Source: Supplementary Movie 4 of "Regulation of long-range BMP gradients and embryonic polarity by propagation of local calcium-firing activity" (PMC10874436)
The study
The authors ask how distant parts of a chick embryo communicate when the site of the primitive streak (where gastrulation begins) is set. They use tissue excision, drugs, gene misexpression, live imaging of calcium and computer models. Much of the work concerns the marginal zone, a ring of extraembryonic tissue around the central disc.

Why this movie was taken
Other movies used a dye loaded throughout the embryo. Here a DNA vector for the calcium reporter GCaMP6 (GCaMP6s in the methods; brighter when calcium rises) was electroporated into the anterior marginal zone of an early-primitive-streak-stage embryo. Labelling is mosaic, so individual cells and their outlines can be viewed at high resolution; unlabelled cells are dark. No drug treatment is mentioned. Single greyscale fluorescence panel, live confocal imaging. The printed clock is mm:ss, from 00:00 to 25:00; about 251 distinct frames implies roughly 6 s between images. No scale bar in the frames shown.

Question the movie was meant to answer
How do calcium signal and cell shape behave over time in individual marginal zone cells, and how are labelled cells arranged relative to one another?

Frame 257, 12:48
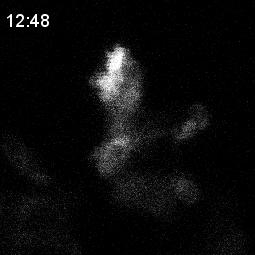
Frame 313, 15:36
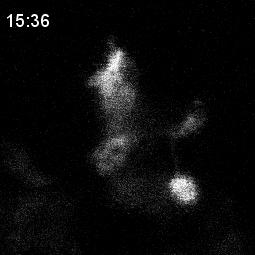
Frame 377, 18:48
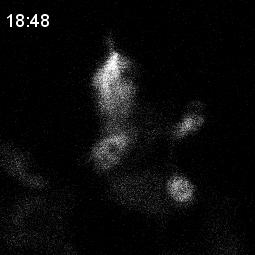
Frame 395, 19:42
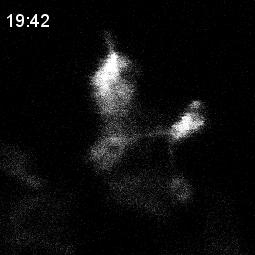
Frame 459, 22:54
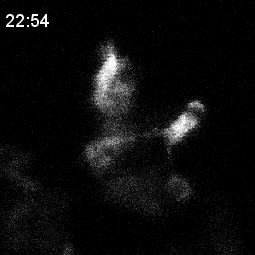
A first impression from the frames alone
Calcium rises in order in two separated cells joined by a strand that lights up with each. Seen: both cells are dim until about 14:50. The rounded cell then brightens several-fold by 15:36, and the strand between the two cells becomes clear. The side cell rises about two minutes later and peaks near 17:45, when both bodies and the whole strand are bright together. Known: thin cytoplasmic links can carry calcium signals in some cultured cells. Inference: non-adjacent marginal zone cells may signal through long processes, a route that could skip neighbours. The delay is long for direct calcium spread through an open bridge, so a slower messenger, a threshold build-up or secreted ATP would fit better. This is one pairing, so chance or a shared trigger remains possible.

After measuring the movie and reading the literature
Two linked cells flash in order, possibly coincidentally
In a chick embryo, two separated cells joined by a thin strand flashed with calcium about two minutes apart, once, as the source paper already shows; the second flash began at the end away from the strand and two later flashes drew no reply, so passage along the strand is not demonstrated.

Whether the strand causes the second flash could not be tested: that needs cutting, blockers or many pairs. What follows concerns one pair of cells in one embryo.

The described sequence is real. The rounded cell rests for nearly 15 minutes, then rises more than five-fold with half-rise at 15.30 min; the spindle-shaped side cell follows at 17.15 min. Background and other cells do not follow this pattern, frames are distinct at 3 s spacing, and lines parallel to the strand barely change, so drift, glare and display scaling do not explain it.

Did the strand carry the message? It brightens along its length with the rounded cell, at about 15.1-15.35 min, and its upper part brightens again with the side cell at about 17.3 min. Nothing creeps along it between. Lower strand follows mainly the rounded cell and upper strand mainly the side cell, but each also responds somewhat to the other, so overlapping processes and one graded bridge are both possible.

Evidence against a relay: the first side-cell rise starts at the far tip, with the strand-side base 0.25 min later (range 0.20-0.30; a check, visible). The side cell rises again at 19.45 and about 23 min; the rounded cell answers in 0 of 2 and cell 2, on the other arm, in 0 of 3. Shifting the side-cell onsets at random places one in the same window 22 % of the time.

Evidence for a relay: the side cell was silent for almost 17 minutes before; the strand near it brightened with the rounded cell; both cells decline almost together (18.50 and 18.65 min). The tip-first start is not constant either: the second event begins mid-body with the tip last, and the third shows only a 0.1 min tip lead.

The 1.85 min lag over roughly 21 µm (scale from Fig. 2b) is far longer than 13.5 s in nanotube-linked retinal cells in culture. I favour independent firing or a shared trigger (about 60 %), with slow strand signalling (20 %) and a secreted factor (15 %) open.

The source paper already presents this pairing: the movie title states it, Fig. 2b iii marks the strands, and the text suggests passage by cytoneme-like processes. Reviewers asked for stronger evidence; the authors replied that they only describe what is seen. What remains is a timing analysis that argues for caution. Other movies cannot resolve strands, and a pair-lag test in Movie 2 is too weak to count.

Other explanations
1. Transmission through the strand with a slow step (IP3, threshold build-up or one-way contact signal). For: order, link, rapid filling of the strand, long quiet period, near-common decline. Against: far-tip start in event 1, no reverse transfer in 2 of 2 later events, n = 1. About 20 %. Not tested.
2. Diffusible signal such as ATP. For: lag of minutes, start away from the strand. Against: cell 2 and the blob do not respond. About 15 %. Not tested.
3. One cell, or sisters on a mitotic bridge. For: continuous-looking strand. Against: one body at rest while the other is near clipping at 20-25 min. A closed sister bridge remains possible. About 5 %.
4. Artefact (drift, focus, glare, clipping, repeated frames). Excluded as main cause by flat regions, sham lines and distinct frames. Out-of-plane drift could contribute to the dim lower strand after 19 min; clipping limits peak heights. Under 1 % for the body signals.

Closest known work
PMC10874436 (source, opened): same cells, strand and interpretation. Left as new: only the timing analysis, which weakens the interpretation.
PMC3310865 (opened in part): calcium passing along nanotubes between cultured human retinal pigment cells, mechanically stimulated; delay 13.5 s in the example; unconnected cells silent. Same: sequential rise in linked cells. Differs: culture, stimulated, about eight-fold faster.
PMC3102083 (opened in part): long bridges between zebrafish epiblast cells, mostly left from division, moving membrane proteins; no calcium passage in the parts read.
PMC7132109 (opened in part): stem-cell cytonemes with localised calcium transients; no relay between two firing cells in the parts read.
PMC8995095 (abstract opening only): protrusion latticework in chick spinal cord neuroepithelium.

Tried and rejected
Duplicate-frame check: none. Glare and sham-line controls: strand survives. Regression of strand brightness on both cells: qualitative only because both bodies clip. Small side-cell step at 15 min: in the tracked disk but within drift in a fixed box, so not relied on. Tip-first start as a general rule: rejected, since event 2 starts mid-body with the tip last. Circular-shift test: chance 22 %, so the single ordering is not significant; it has only three onsets. Movie 2 pair-lag test: no excess, no positive control, not counted as evidence. Strand brightness cannot separate one continuous bridge from two overlapping processes.

